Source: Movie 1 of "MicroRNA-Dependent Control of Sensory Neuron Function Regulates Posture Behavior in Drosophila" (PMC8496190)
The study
The authors examine self-righting, the movement by which a larva restores its normal position after being turned upside-down, and ask which sensory inputs and which genes it depends on.

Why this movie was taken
It is the normal-orientation half of a pair testing whether the direction of gravity matters for larval movement and self-righting; the companion movie films a larva with the gravitational field inverted. Here a single wild-type first instar larva, about 30 min old, is free on a substrate, right-side up. Single greyscale panel; no fluorescent marker or treatment is mentioned, so brightness reports no gene or signal. Frame interval, total real time, scale and lighting are not given. The file has 1637 frames, of which about 389 are distinct, so many are repeats.

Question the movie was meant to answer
What does a young larva do on a substrate when gravity is in its normal orientation, for comparison with the inverted condition?

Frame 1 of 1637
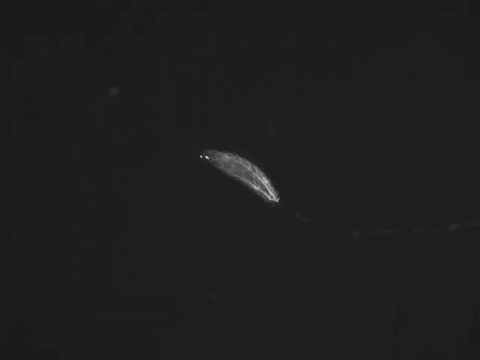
The system is a newly hatched larva, a soft-bodied crawler whose segmental body-wall muscles work against a fluid-filled body cavity. In *Drosophila* larvae generally, circuits in the ventral nerve cord drive contraction waves from tail to head for forward crawling. Ventral denticle belts grip the substrate, and stretch-sensitive neurons in the body wall report each segment's movement. Bending at the front lets the larva sample its surroundings and steer.

Upright, gravity presses the denticle-bearing belly onto the substrate, so gravity and ventral contact agree. Inverting the field separates them, and this movie supplies the baseline for asking whether the larva relies on gravity or on touch.

Here the larva is probably between or within crawling strides, its body extended and gently curved toward its left. The two air-filled dorsal tracheal trunks scatter light and converge on the posterior spiracles, which identifies the tail. The opposite, darker, tapered end is the head, where the bright points are probably glints off the mouthparts or wet cuticle. The clear paired trunks fit a dorsal-up posture, though the body is translucent enough that they alone don't prove it. A faint track behind the tail suggests earlier forward crawling, but one frame cannot show whether the larva is moving now.

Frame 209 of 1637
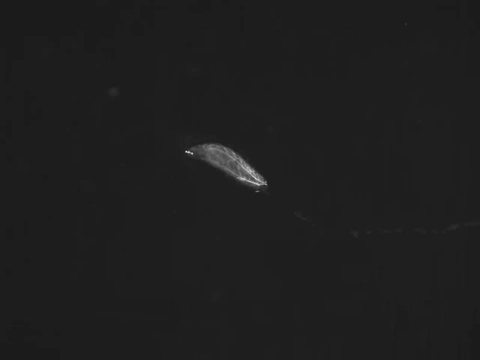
The larva is crawling forward, then pauses and bends its head, so the earlier guess of forward travel away from the faint track holds. The tail advances first while the head stays almost planted, shortening the body by about a tenth. A band of paler, more opaque tissue then moves from the rear, through the middle, to the front, and as it reaches the front the head extends and the body lengthens again. This is a tail-to-head peristaltic stride: the band is probably body wall and organs packed together where longitudinal muscles have shortened, although individual segment borders are not resolved. The head's reach probably comes from relaxing front muscles helped by body-fluid pressure.

After a net advance of roughly a fifth of a body length, the larva straightens and holds its place. Its head then swings to its left while the tail stays put, probably through stronger contraction of the left anterior muscles. In larvae generally, such bends sample the surroundings or begin a turn; which this is remains open.

Both tracheal trunks stay in view, so there is no sign of rolling: with gravity normal, the larva moves without changing its dorsal-up posture.

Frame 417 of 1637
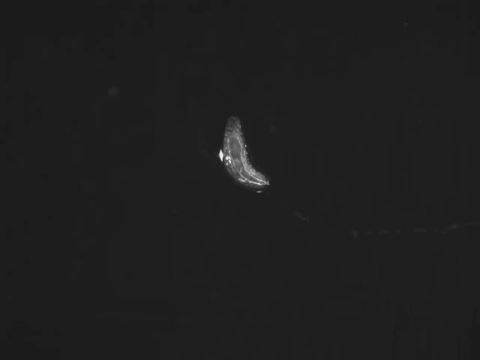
The larva reverses its head sweep and begins reorienting to its right, so the earlier left bend did not become a turn. After the left bend is held, and slightly deepened, the front folds sharply across to the right and the body shortens. The front then extends in its new direction, roughly at right angles to where the head had pointed. The tail stays nearly in place, so this is steering without a completed stride.

The right-side longitudinal muscles of the front and middle segments probably contract while the left side relaxes. Renewed extension probably comes from the bent muscles relaxing as body-fluid pressure pushes the front out. In larvae generally, such head casts compare cues on either side before a run; no cue is visible here.

Both tracheal trunks remain visible, so the turn occurs without rolling. The bright points now lie along the left flank, so they are probably reflections off wet cuticle or fluid rather than mouthparts, as I had allowed.

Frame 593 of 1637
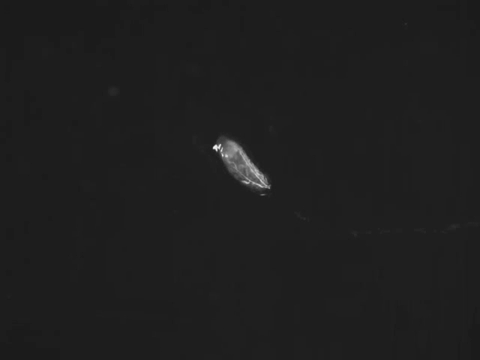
The larva abandons the rightward bend without crawling into it: it pulls its front back and straightens along the line of its tail. Before this, its head retracts slightly and reaches out again, then stays extended to the right for most of the interval. The withdrawal that follows is abrupt, leaving the body about a fifth shorter, with a blunt, widened front. So the reorientation I described earlier was, at least for now, another head cast rather than a committed turn.

The tail barely moves, which argues against a forward stride, where the rear would be drawn up. Longitudinal muscles on both sides of the front segments probably contract together, and the nearly constant volume of the fluid-filled body makes the shortened region bulge. This could be a reset before another sweep or the start of a backward wave, but a clear backward shift of the tail is not seen.

Both tracheal trunks remain in view, so the larva has not rolled even during this strong contraction.

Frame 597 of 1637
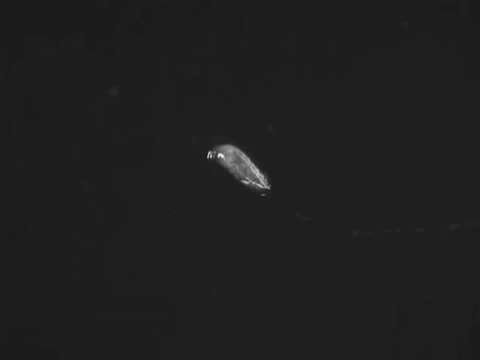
The larva turns the withdrawal into a new head cast, this time to its left. Within a few frames its front segments swing from roughly in line with the tail to a clear leftward bend, so the right flank arches outward and the left flank becomes the inside of the curve. The tail and rear half stay in place, supporting the reset-before-a-sweep reading and weakening the idea of a backward wave.

The change from a straight, shortened front to a curved one suggests that contraction, probably symmetric a moment ago, is now biased to the left longitudinal muscles of the anterior segments while the right side yields. Lateralized premotor activity in the nerve cord probably drives this, but the movie cannot show it. Having bent left, then right, and now left again, the larva is still sampling or choosing a heading rather than striding. The tracheal trunks remain paired in view, so this is bending without rolling.

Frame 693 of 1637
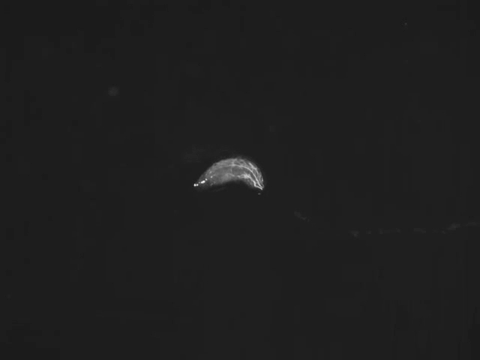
The larva deepens the left head cast into a whole-body bend and appears to commit to it, unlike its earlier, abandoned casts. Its head first sweeps round until the body forms a C, then reaches outward on the new heading while the tail stays almost fixed. Late in the interval the tail shifts by about a tenth of a body length toward the head's side, and the bend spreads into the rear segments as the front straightens.

Left longitudinal muscles probably contract in progressively more posterior segments while the stretched right side yields; fluid pressure could help extend the front as its muscles relax. The late tail movement suggests the rear is starting to follow the turn, perhaps opening a forward stride, but no complete contraction wave is seen.

Both tracheal trunks remain visible, though nearer the inner flank, with fine branches exposed on the outer side. A slight tilt is possible, but the larva has not rolled over.

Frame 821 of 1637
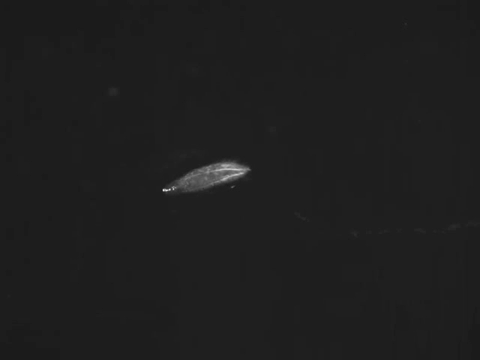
The larva converts the left bend into forward travel, so the commitment I suggested earlier holds. A pale contracted patch first moves from the middle to the front, and the head reaches ahead while the tail stays planted. The tail then quickly swings outward, toward the larva's right, lining up behind the head as the C-shaped bend opens. The rear turns pale and compact as it swings, and this band runs forward through the middle to the front while head and tail hold still. When it arrives the head extends again, and at the end the rear follows, leaving the body almost straight and the head about a third of a body length farther on.

So the tail's swing is the first step of a tail-to-head contraction wave, and the hold that follows is the wave in transit rather than a rest. The earlier front patch was probably a partial wave that began at the bend. In other larvae, too, peristaltic waves bring the rear into line after a head sweep, and after large sweeps the first wave tends to begin near the bend (PMC3156121). Contraction probably also becomes more balanced between the two sides.

The paired tracheal trunks are more evenly spread across the rear, so any earlier tilt was slight: the larva turns and resumes crawling without rolling.

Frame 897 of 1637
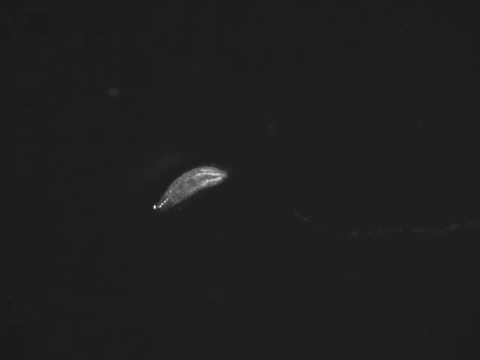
The larva keeps crawling and steers left as it goes, rather than stopping to cast. First the rear draws in while the head stays almost planted, shortening the body by about a tenth and completing the pull-up begun earlier. A pale contracted band then travels from the rear through the middle to the front while both ends hold nearly still. As it reaches the front, the head swings to the left, arching the right flank outward, and extends on the new heading. Finally the tail pulls forward again, quickly, with the head nearly still, for a total tail advance of about a quarter of a body length.

The rear is again pale, compact and blunt, so the most posterior segments are probably contracting at the start of another forward wave. The left swing begins just as the previous wave arrives in the front segments, so a left bias in the anterior longitudinal muscles is probably superimposed on a more symmetric rhythm, and turning and propulsion overlap.

Both tracheal trunks remain visible, so this combined movement also occurs without rolling.

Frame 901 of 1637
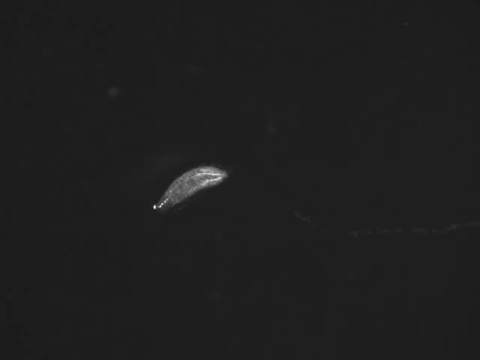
The larva does not visibly move over these few frames: head, tail and the leftward curve of the body all hold their positions. This is probably one exposure shown more than once, so the stillness says nothing about whether the larva has paused.

The held posture shows where the stride stands. The rear third is paler and more compact than the middle and front, and the tail has just advanced toward a nearly still head. The posterior segments are therefore probably contracted, at the start of a forward wave that has not yet reached the middle of the body.

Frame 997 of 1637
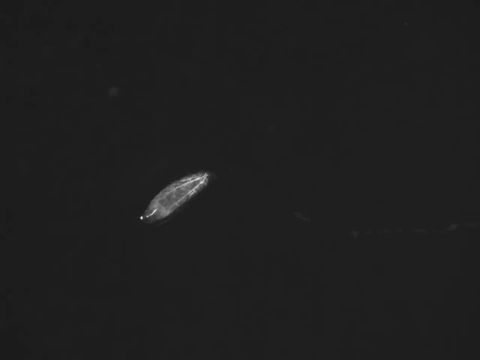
The larva completes the forward stride that had begun in its rear and runs most of a second contraction wave, while carrying the left turn through. At first the head and tail barely advance, but the pale contracted band passes from the rear through the middle to the front, and the front segments shorten and widen behind the narrow head. The head then reaches ahead by over a tenth of a body length. The tail follows quickly while the head is still advancing, then draws in a little more as the head stays nearly still. The net gain is about a fifth of a body length.

A second band then crosses from rear to front with both ends almost planted, and the front widens again, so the interval ends at about the same phase of the cycle as its early bulge. The repeat shows that crawling is rhythmic: the band marks segments contracting in sequence, and the front bulge is where each wave ends and displaces body fluid.

The body axis turns slightly left and the curve flattens, probably as left and right longitudinal muscles become more balanced. Both tracheal trunks are now well spread and symmetric, so the larva remains dorsal-up.

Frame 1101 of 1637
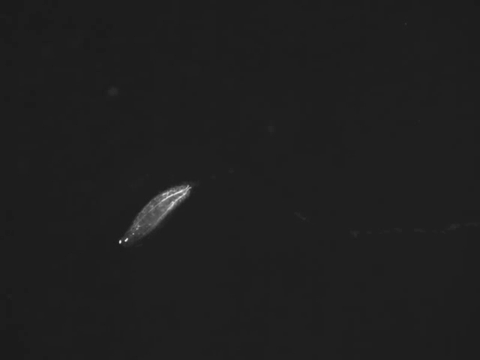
The larva keeps running forward through another stride, now with little steering. The head first reaches ahead quickly, lengthening the body by nearly a tenth while the tail follows more slowly. The head then stops and draws back slightly as the tail creeps forward; the body shortens and a contracted, paler band travels from the rear through the middle until the front bulges again. From that compact posture the head reaches out once more, slowly then faster, leaving the larva long and slender. Over the interval, the head gains about a third of a body length and the tail about a fifth.

This is the same sequence as in the previous strides: the wave ends in the front segments, which probably then relax as fluid pressure extends them. The head moves mainly after a wave arrives and the tail mainly as the next one starts.

The axis turns less than ten degrees left, so left-right muscle activity is probably close to balanced. Both tracheal trunks remain visible, with no sign of rolling. Faint new marks behind the tail along its path strengthen the idea that the older track came from crawling.

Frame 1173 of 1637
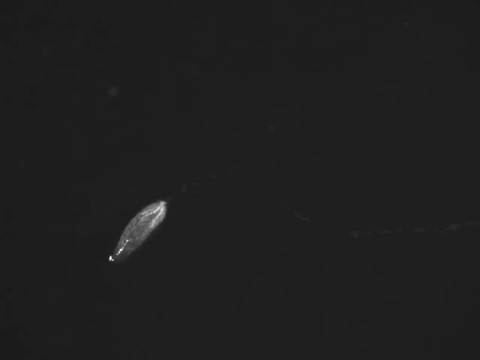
The larva completes the stride that began with its last reach and starts another, adding a slight left turn. The tail draws in first while the head holds its place, shortening the body by over a tenth and widening the rear half, which also turns pale and compact. The pale, wide region then shifts through the middle to the front while the rear slims, with little forward travel. The head then reaches ahead and a little to the left, and the tail quickly follows while the head is still advancing, making the rear broad again.

This is another tail-to-head contraction wave, and here width and brightness shift together, as expected if each stretch of body wall shortens, thickens and then relaxes; single segments remain unresolved. The tracheal trunks bow and kink in the rear when it is short and straighten as it slims, as expected if posterior longitudinal muscles shorten the body wall around them.

The axis turns left by less than ten degrees, so left-side contraction is probably only slightly stronger. Both trunks remain visible, so the larva keeps crawling without rolling. Fresh marks lie where the tail has just been.

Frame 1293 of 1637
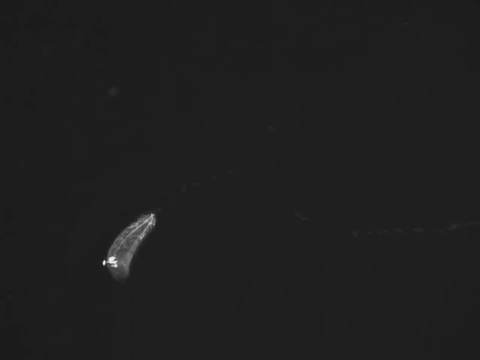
The larva completes another forward stride and runs a second contraction wave, then breaks off its nearly straight run to bend left. At first it gains almost no ground while the contracted band leaves the broad rear, which slims, and reaches the front, which becomes blunt and wide. The head then reaches ahead quickly with the tail following, and the tail draws in further once the head stops. A fainter second band follows the same rear-to-front course while head and tail hold nearly still. The tail gains about a fifth of a body length.

As this second wave reaches the front, the front swings sharply left with little further tail movement, arching the right flank. Left anterior longitudinal muscles probably contract as the right side yields. The bend begins from a slim-rear, wide-front posture, at the moment when a straight stride would extend the head forward, so steering probably takes over as a wave ends; whether this is a head cast or a committed turn is open.

The dark head now lies well beyond the bright points, confirming that these reflections do not mark its tip. Both tracheal trunks curve with the body and stay apart, so the larva has not rolled.

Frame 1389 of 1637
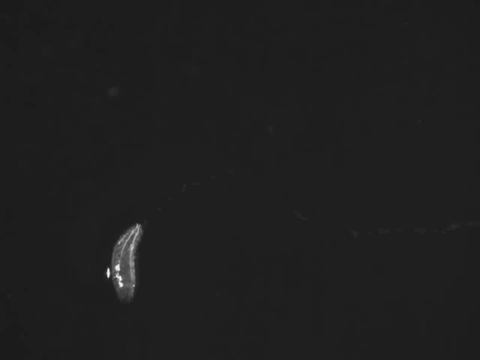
The larva settles the open question by making a committed left turn. Its left bend first deepens until the body is strongly curved. The head then reaches ahead and swings partway back to the right, so the initial cast overshoots the heading finally taken. With the head almost still, the tail swings quickly toward the larva's right and lines up behind it, as in the earlier large turn. The rear is pale and compact as it swings, and the contracted band then passes forward until the front segments are broad. The head extends and the tail follows by a smaller amount.

Left anterior longitudinal muscles probably contract hardest at the peak of the bend, then ease as fluid pressure extends the front. The tail's swing again opens a tail-to-head wave, so the larva realigns its rear with the same movement that restarts crawling. The line from tail to head ends about 15 degrees farther left than when the cast was first seen, and nearly 30 degrees left of the preceding run, with some curve remaining. Both tracheal trunks stay visible, so the larva again reorients without rolling.

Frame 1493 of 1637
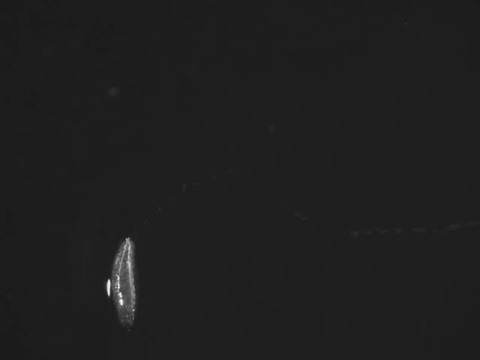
The larva finishes aligning behind its left turn and resumes forward crawling, so the renewed advance suggested by its last reach is borne out. The head and tail first move ahead together. The head then stops while the tail slides toward the larva's right, straightening the rear. With the body compact and both ends nearly still, a contracted band then moves forward until the front is broad, though reflections along the right flank partly obscure it. The head reaches ahead, fast then slower, and the tail creeps after it. The body lengthens by over a tenth; the head gains about three-tenths of a body length and the tail nearly a fifth.

The rear again comes into line as a wave starts there, and the front segments probably relax and extend under fluid pressure once the wave has reached them. Left-right muscle tone probably evens out. The axis turns roughly another 10 degrees left, mostly through the tail's swing.

The bright streak outside the right flank travels with the larva, so it is probably light caught on a fluid meniscus. At this size, such a film may help hold the larva down, which bears on the gravity comparison. Both tracheal trunks remain visible, with no rolling.

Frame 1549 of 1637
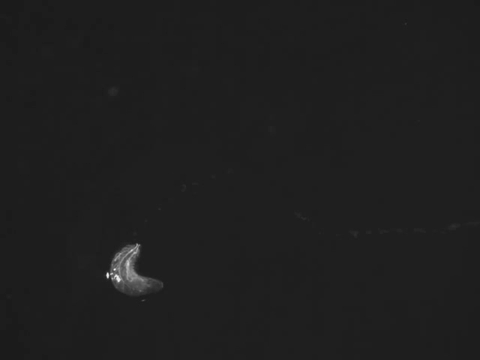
The larva breaks off its forward run and steers sharply left again. It first pulls its head back, shortening the body by roughly 15% while the tail hardly advances. The shortened front then swings left quickly and reaches out more slowly, until the head points nearly at a right angle to the rear. This resembles the earlier retraction before a sweep, and whether it is a head cast or a committed turn is still open.

Longitudinal muscles on both sides of the front probably shorten it first, then left-side contraction dominates as the right flank yields and stretches. The tail drifts about a seventh of a body length, mostly toward the larva's left, so the rear is not fully anchored; this is no clear stride.

Fine ridges along the inner flank are probably compressed cuticle. The outer bright streak shrinks as the right flank arches, supporting a curvature-dependent reflection, probably from a fluid meniscus. The tracheal trunks crowd toward the inner flank, allowing a slight tilt, but both remain visible, so the larva has not rolled.

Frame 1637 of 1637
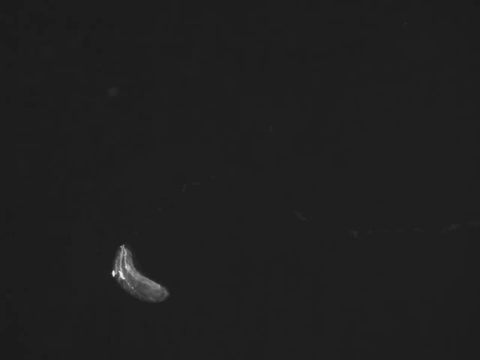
The larva turns its left cast into another committed turn, settling the question left open. The head first reaches ahead and swings partway back to its right, by about an eighth of a body length, while the tail stays planted. The tail then swings quickly outward, toward the larva's right, by nearly a fifth of a body length as the head holds, and the C-shaped bend opens. This is the same overshoot-and-realign sequence as before. The line from tail to head changes by only about 6 degrees over these frames, but it ends nearly 40 degrees left of the run that preceded the cast, close to the size of the first turn.

During the tail's swing the rear is compact, and paler tissue then appears farther forward until the front is blunt and dense, so a contraction wave probably accompanies the swing here as in the earlier turns. Left longitudinal muscles probably ease while the rear's grip releases. The movie ends before the head can reach ahead again.

The tracheal trunks spread apart again, so any tilt was slight. Across the movie the larva crawls, casts and turns without rolling. That is the normal-gravity baseline; alone it cannot separate gravity from ventral contact as the orienting cue.

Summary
The larva moves by contracting segmental body-wall muscles against a fluid-filled cavity. In *Drosophila* larvae generally, nerve-cord circuits send contraction waves from tail to head for forward crawling, and left-right imbalance bends the body. No frame interval is given, so times are frame numbers.

By frame 209 the larva takes one stride, then bends left. It casts right by 417, abandons that heading by 593, and bends left again by 597. This bend becomes a turn (693), and the tail swings into line by 821. A run of strides with slight left steering follows to about 1290. In each, a pale contracted band passes from rear to front in roughly 30–45 frames, and successive waves start about 70 frames apart; single segments are not resolved. Left turns follow at 1293–1450 and 1549–1637, separated by renewed crawling. All three turns change heading by roughly 35–40 degrees. Overall the tail moves a little under two body lengths and the body axis turns left by about 155 degrees. Both dorsal tracheal trunks stay visible in the sampled frames, with no sign of rolling.

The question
With gravity normal, a young larva placed right-side up crawls forward by peristalsis, pauses, sweeps its head and turns, without rolling. The movie answers this descriptive question clearly for one animal: contraction waves appear in 50–100, 740–1290, 1345–1390 and 1410–1450, an abandoned cast in 260–593, and committed turns in 597–821, 1288–1450 and 1510–1637. It answers the wider question only partly. The larva is never upside-down, so self-righting is not tested, and gravity and belly contact always agree, so their roles cannot be separated. That needs the inverted companion movie and more animals. Without a time or length scale, crawling speed cannot be compared in real units, though stride and pause lengths can be compared in frames within the movie.

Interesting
1. Every committed turn goes left (597–821, 1288–1450, 1510–1637) and the run curves left too; the one clear right cast is abandoned (260–593). The larva in the inverted companion movie also makes its later large turns in one rotational sense on screen, though its first bend goes the other way. This could reflect individual handedness, a shared unseen cue such as lighting, or chance. The pattern is clear, its cause very uncertain. Score many larvae repeatedly, rotating the arena between trials.

2. Each turn follows a sequence: the head is cast to the left, then reaches out, partly swinging back in the later two turns, and the planted tail swings into line. A contraction wave accompanies the tail's swing (740–780, 1345–1390, less clearly 1600–1637), so the rear seems to be realigned by the first stride on the new heading. Other larvae also use peristaltic waves to bring the rear into line after a head sweep (PMC3156121). I am fairly sure of the sequence and unsure what releases the tail. Image denticle contact and muscle calcium at higher magnification, and silence posterior motor neurons during the turn.

3. A bright streak beside the body travels with the larva, on its left flank in 310–592 and its right flank in 1293–1637, and shrinks as the flank arches (1493–1549). Its side depends on the larva's orientation to the light, so it is probably a reflection from a fluid meniscus around the body rather than a one-sided feature. At this size, surface tension might rival body weight and mask gravity. My confidence is moderate to low. Vary surface wetness in both orientations and measure detachment force.

